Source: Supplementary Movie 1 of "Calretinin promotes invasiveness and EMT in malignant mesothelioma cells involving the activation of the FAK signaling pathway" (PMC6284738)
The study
The authors use a lentivirus to overexpress calretinin, a calcium-binding protein used as a mesothelioma marker, in human mesothelioma cell lines, and compare these with unmodified (wt) cells in culture assays.

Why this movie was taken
It is one of four invasion-assay movies (two lines, each wt and calretinin-overexpressing). The cells here are MSTO-211H, a biphasic mesothelioma line, overexpressing calretinin. Cells were grown to confluence on a thin Matrigel coat (0.1 mg/ml) in a 96-well plate and scratched with a wound-making tool; gap and cells were then covered with Matrigel (1 mg/ml), a basement membrane matrix, with medium on top. Single grey-scale panel from an IncuCyte live-cell imager, no fluorescent marker. One image every 2 h; printed clock from day 0, 1:49 to day 3, 15:51. Scale bar 400 µm.

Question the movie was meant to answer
What do the cells on either side of the scratch do when the gap is filled with matrix, and how does the gap change over time, if at all?

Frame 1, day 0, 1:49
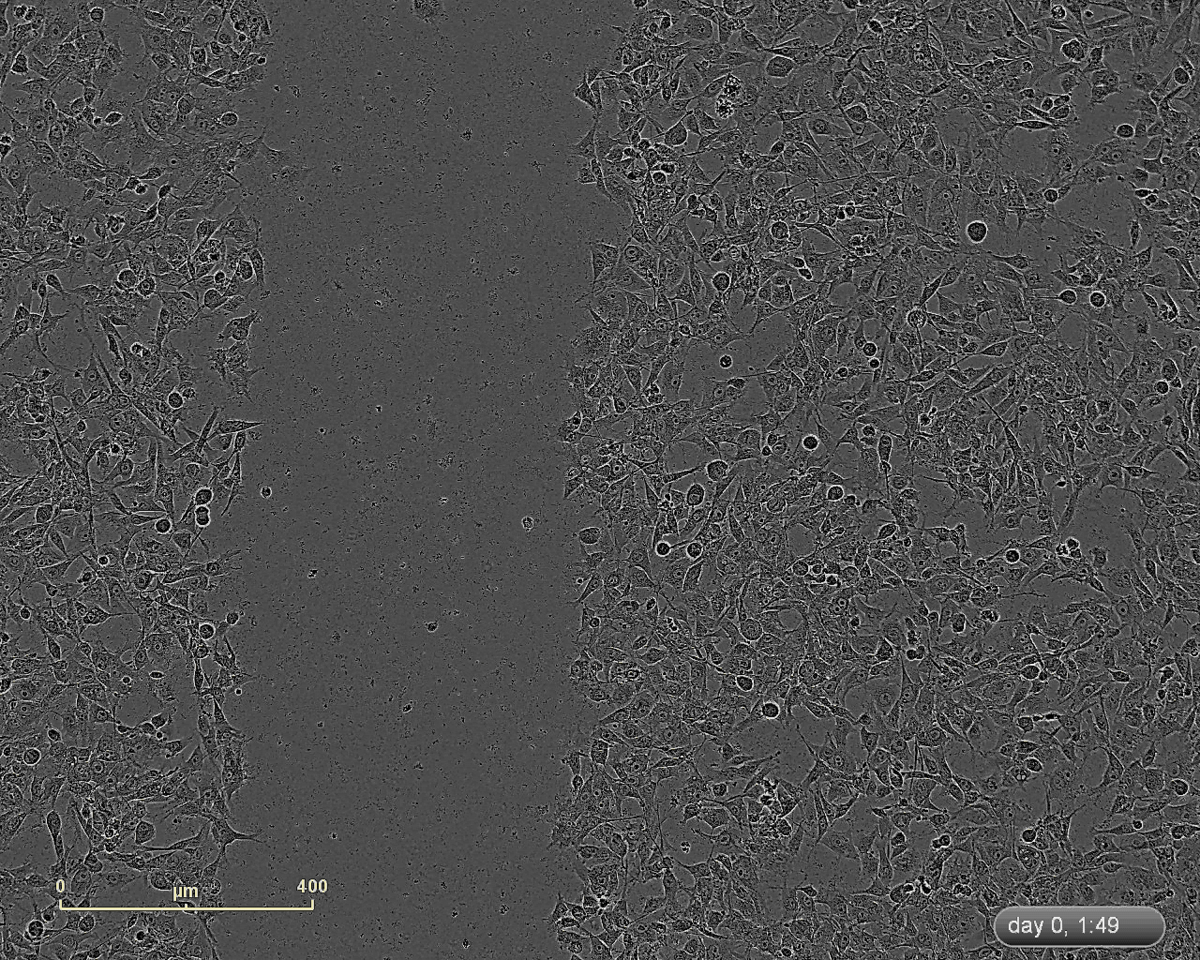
Mesothelioma cells line both sides of a fresh scratch, and the assay asks whether they can enter the matrix now filling it. MSTO-211H is a biphasic line, and the sheet shows that mix: polygonal, epithelioid-looking cells with clear nuclei and nucleoli lie among spindle-shaped cells with long, thin processes. Calretinin, which buffers cytosolic calcium and has been found with focal adhesion kinase at the focal adhesions of mesothelioma cells (PMC6321210), could influence adhesion and motility. It is overexpressed here but invisible, since contrast comes only from cell shape and thickness.

Matrigel is mainly laminin and collagen IV. To advance, cells generally grip it through integrins, push out actin-driven protrusions, and either digest it with proteases or squeeze through. They might also creep along the thin coat beneath the gel, which this flat view cannot easily separate from true invasion. Division behind the edge could add cells as well.

At this point, the gap is roughly 500-550 µm wide and almost cell-free. The exceptions are a small, flat group of cells left in mid-gap at the field's edge, which could later seed filling from within, and a few small round bodies, probably stranded cells or debris. Edge cells are attached and spread, and some already extend short, pointed processes into the gap, but no advance can be judged from one frame. The sheet still has small openings. Scattered round, bright-rimmed cells are probably mitotic, loosely attached or dying.

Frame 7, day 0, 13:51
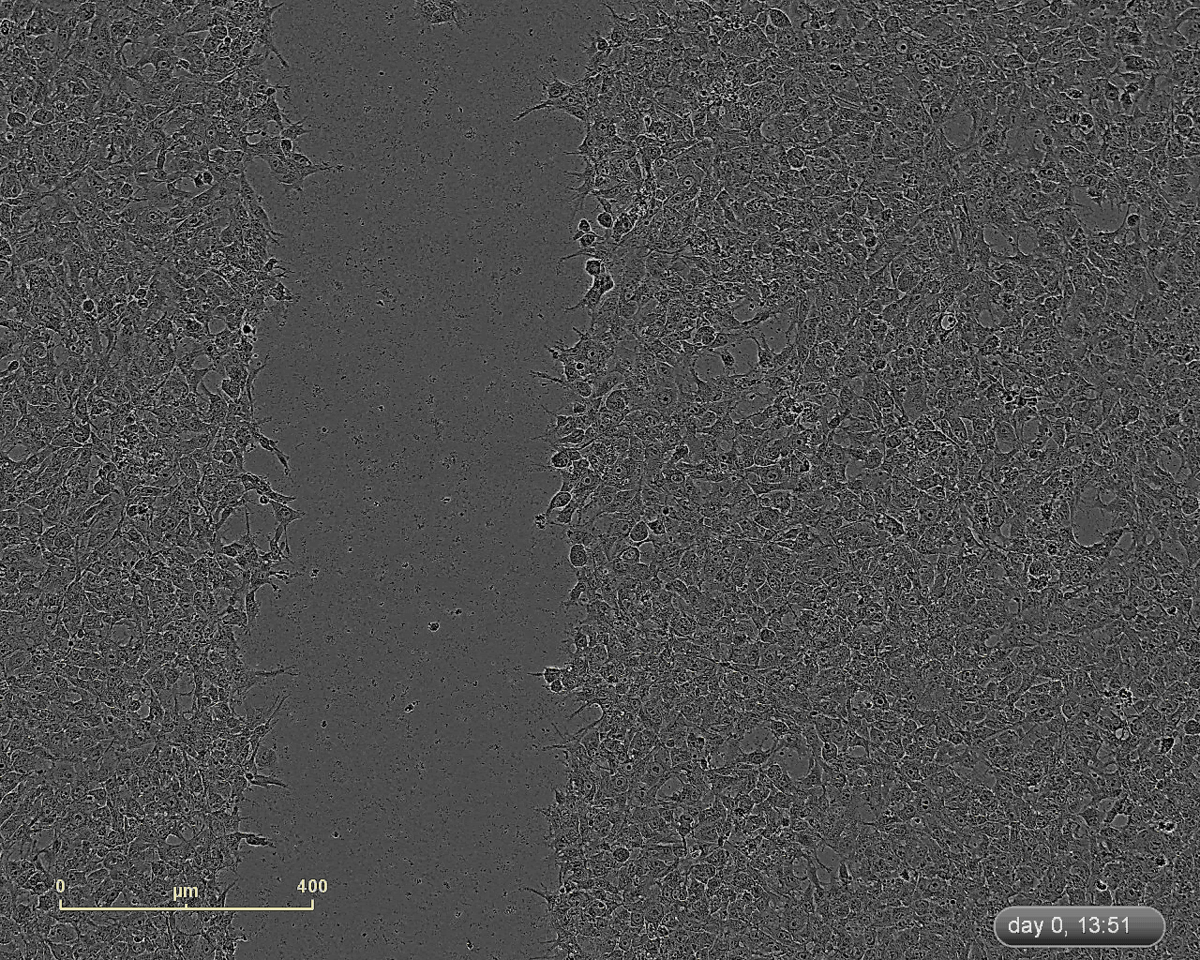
The cells put most of their early effort into closing up the sheet rather than crossing the gap. Over the first 6 h or so they spread and flatten against one another, most of the openings behind the edge shrink or fill, and many round, bright-rimmed cells disappear. Those cells probably reattached after the handling, finished dividing or were lost; division may also add to the crowding. A slight change in focus or in the overlying gel could exaggerate the flattening.

Both edges creep only slightly, at about 3 µm/h each, leaving a gap of roughly 450-470 µm, which suggests that the matrix resists them or that they have yet to mount strong protease-driven entry. Advance is uneven: a few single cells and small groups push out tapering, branched processes tens of micrometres ahead while remaining connected to the sheet. These look like actin-driven probes pulling on the matrix, though protease activity is not visible. Some edge cells are rounded and clumped, perhaps poorly anchored. The mid-gap remains unoccupied except for the small stranded group at the field's edge, which stays attached and begins to put out short processes.

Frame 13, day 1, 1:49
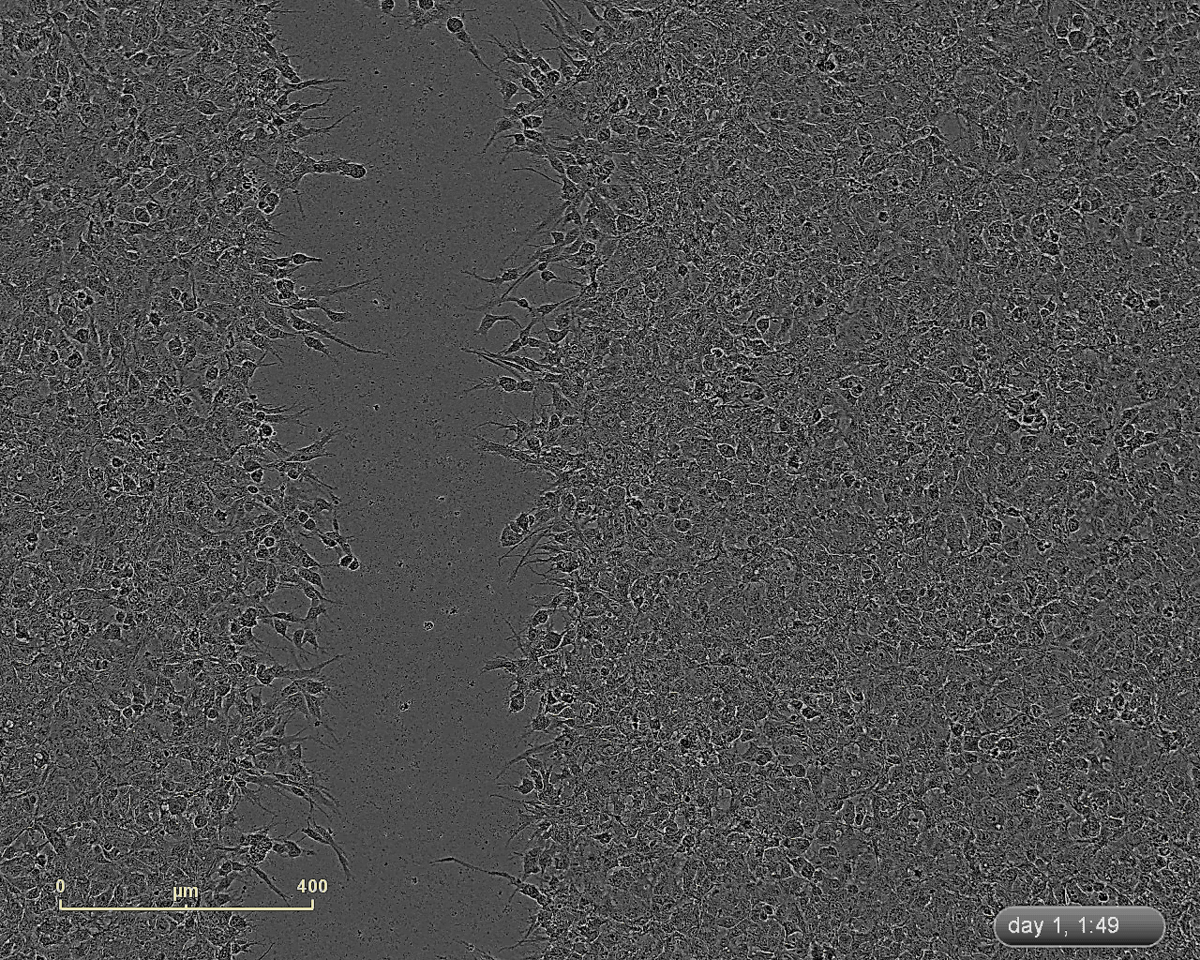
The cells have switched from closing the sheet to entering the gap, and the advance builds mainly after about day 0, 19:49. On both sides, edge cells elongate into spindles pointing into the matrix, with long, thin processes ahead of their bodies. The gap narrows to roughly 300-350 µm on average, and to about 240 µm or less where opposing leaders are furthest out. Each front now moves at about 7 µm/h, against about 3 µm/h in the first 12 h. Most spindles trail in strands still joined to the sheet, suggesting traction-driven, loosely collective invasion. The delay could reflect time needed to build up adhesions and proteases, but neither is visible, and creeping along the coat remains possible.

Behind the edge, the last openings fill by about day 0, 19:49, and round cells come and go, probably including mitoses, so crowding may help push the front. The clumped edge cells have given way to spindles, so any poor anchorage there was temporary. The stranded mid-gap group also becomes active: one of its cells now stretches toward the nearby front.

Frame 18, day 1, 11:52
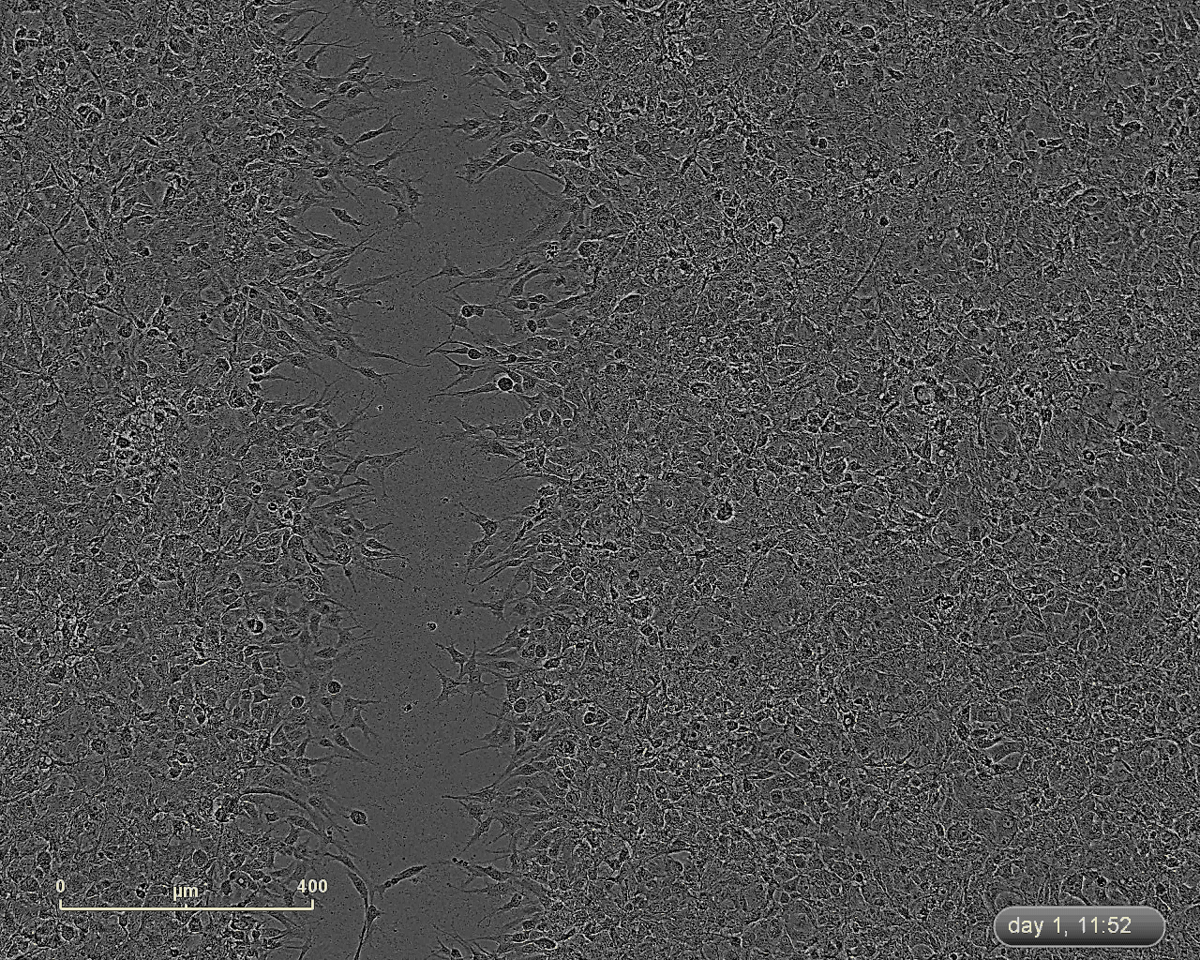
Both fronts keep invading at a sustained pace rather than speeding up: the gap falls to about 200-250 µm on average, from roughly 120 to 280 µm along its length, at about 4-6 µm/h per side, and a few opposing tips almost touch. Debris in the mid-gap holds its place, so nothing suggests that the gel is contracting and pulling the edges together. This evidence is limited, because the debris may rest on the coat beneath the gel.

Leaders are now more varied. Many are still spindles followed by strands, but several are star-shaped with processes in different directions, and a few stand nearly clear of the sheet, so invasion is less strictly collective than I described. Recesses persist where no leaders emerged, suggesting that leaders open the way for followers, perhaps by proteolysis. The mid-gap group at the field's edge has merged with the fronts, forming a bridge.

The sheet stays closed despite losing cells forward, consistent with spreading or division, though its cells rearrange less from one image to the next than on day 0, probably because they are more crowded. One large round cell persists for about 8 h, too long for ordinary mitosis; it is probably arrested, dying or extruded.

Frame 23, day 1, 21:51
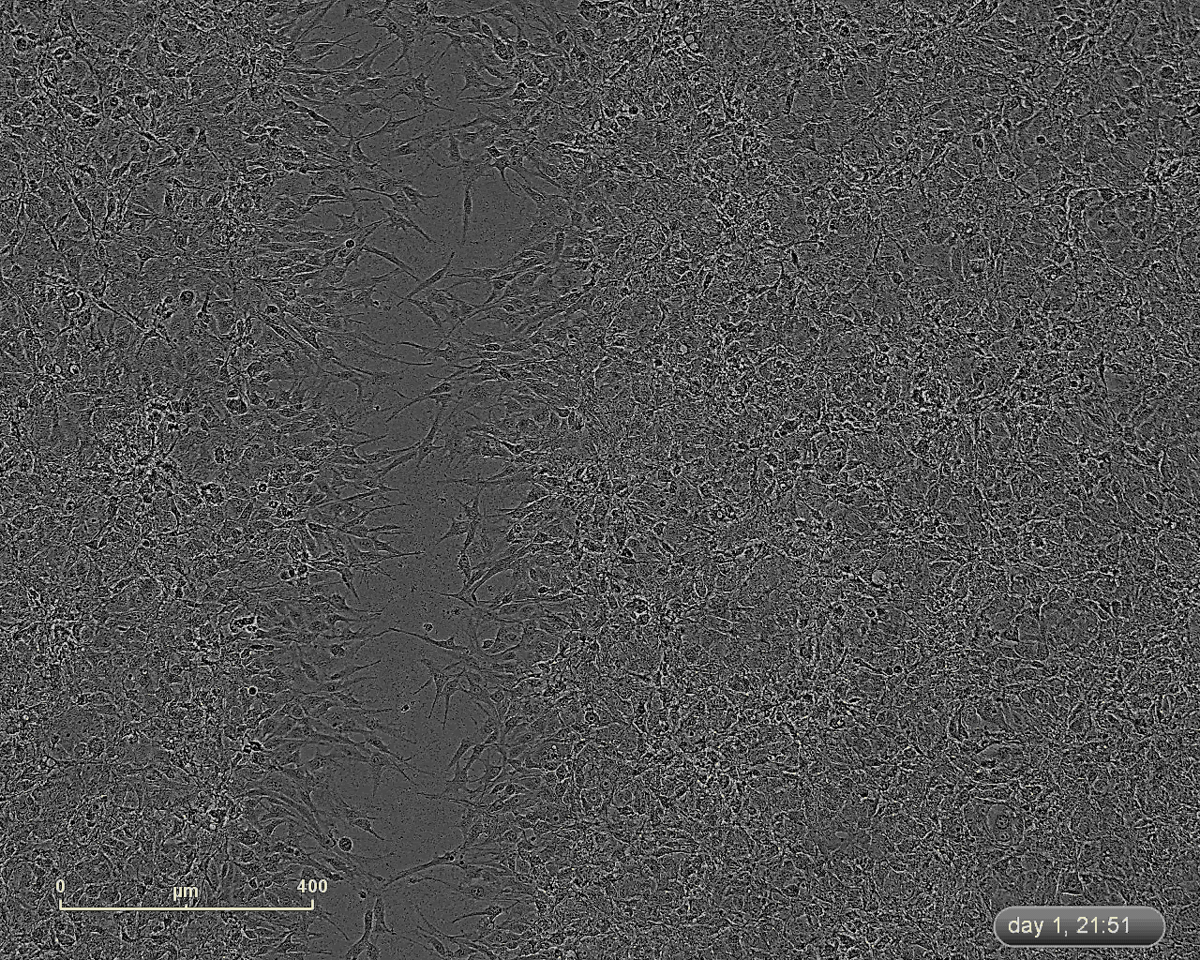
The invasion now advances on a broad front, with followers catching up while the leaders still gain some ground. Cells move up between the leaders and fill most of the recesses on both sides, so the gap averages only about 110 µm, with the narrowest stretches down to about 40 µm, and opposing processes meet or overlap in several places. A path already opened or softened by leaders would explain the filling, though proteolysis remains unseen. Each front covers only about 3-5 µm/h, and the sheet behind rearranges less and less, so the tissue is slowing as it crowds or uses up its medium.

Leaders also appear to divide inside the gap. One star-shaped leader rounds up at about day 1, 15:51 and is replaced by spread cells at the same site by 17:49; its neighbour becomes lens-shaped and then resolves into two touching bodies about 2 h later. Division therefore probably adds cells at the front itself.

Contact does not immediately seal the gap. Where fronts meet, spindles make thin links with open pockets between them, and one cell beside the largest recess stretches along the gap rather than across it, perhaps turned by contact with neighbours. The earlier bridge at the field's edge loosens before a spindle spans there again.

In the sheet, the long-lived round cell loses its bright rim and turns granular, which favours death over arrested mitosis.

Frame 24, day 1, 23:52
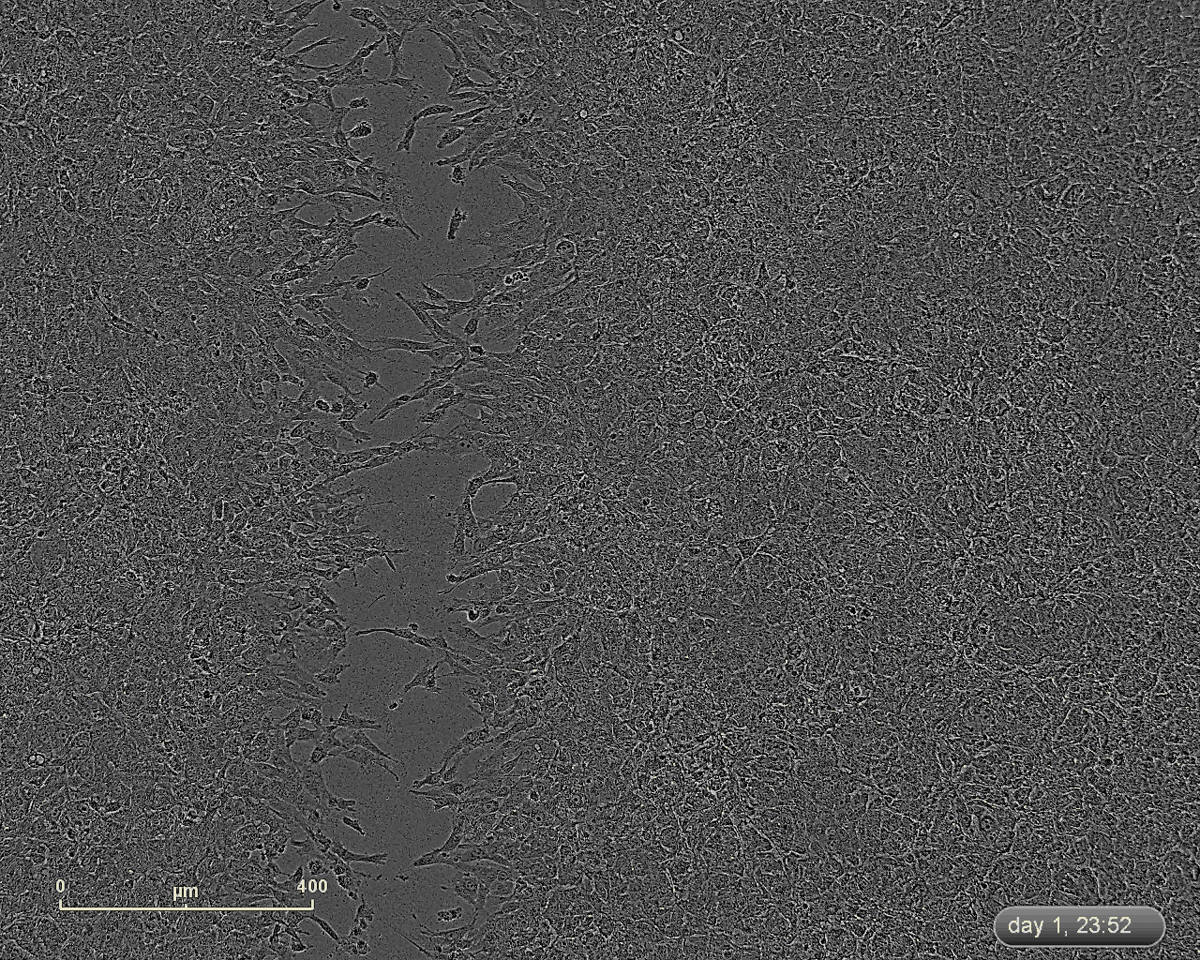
The invading cells abruptly pull back, interrupting the advance within one 2 h interval. On both sides, leaders shorten many of their long processes and become compact, sharply outlined bodies. The spindle that hung into the largest recess gives way to a small, isolated remnant, the link near the field's lower edge breaks, and a process tip seems stranded in the gap. The gap stops narrowing, at about 100-110 µm on average, with bare areas widening where processes withdrew, although thicker strands still span it near mid-field. The fine texture of the bare gap stays equally sharp, so this is a real shape change rather than a loss of focus there.

The sheet responds as well: its round cells and granular clusters largely vanish, it flattens, and its cell pattern, which had hardly been changing, is suddenly rearranged. Such a synchronous, field-wide response suggests a shared disturbance rather than contact between fronts: probably actomyosin contraction and weakened adhesion after a change in medium, temperature or osmolarity. The whole field also shifts by about 18 µm, more than twice its usual offset between images, as if the plate had been handled. A medium change would fit all of this, including loose cells being washed off, but none is recorded in the background. Disturbance of the gel itself or death of some leaders remains possible.

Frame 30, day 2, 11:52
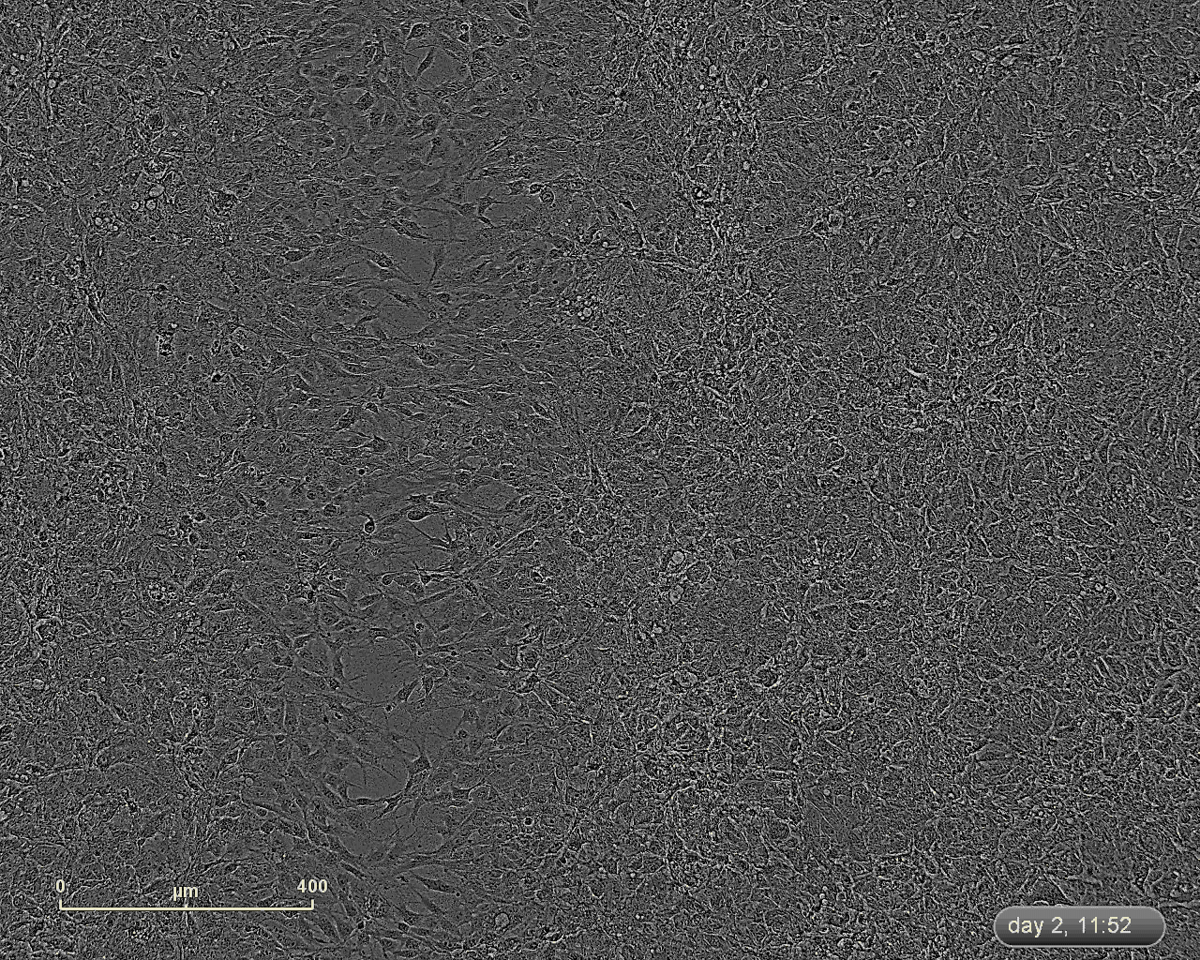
The cells recover from the retraction and largely close the gap, so the stress was reversible for most of them. Recovery is not immediate: at day 2, 1:49 many leaders are still compact, several rounded bodies sit loose in the gap, and it is no narrower than before. By 3:50 cells on both sides again send out long processes, and by 5:51 spindle and star-shaped cells link the fronts at many levels, enclosing separate pockets of matrix. From 1:49 to 5:51 the average open width falls from about 110 to 43 µm, about 8 µm/h per side and roughly twice the speed just before the retraction. The sheet also rearranges much more between images than it had, so the disturbance seems to have remobilised the whole tissue. Fresh medium or a loosened gel could do this, but both are guesses.

Closure then proceeds pocket by pocket rather than as two straight fronts meeting. Followers move in along the bridges and spread, and by 11:52 only scattered pockets remain, the largest about 90-100 µm across, bordered by arching, thinly stretched cells. The former gap holds flatter, more loosely packed cells, many still aligned across it, while the sheet behind stays denser and perhaps partly layered. Migration therefore probably supplies most of the filling, with division a possible addition.

Round cells reappear in the sheet, so any washing off was temporary; some may be mitotic, and granular clusters are probably dying.

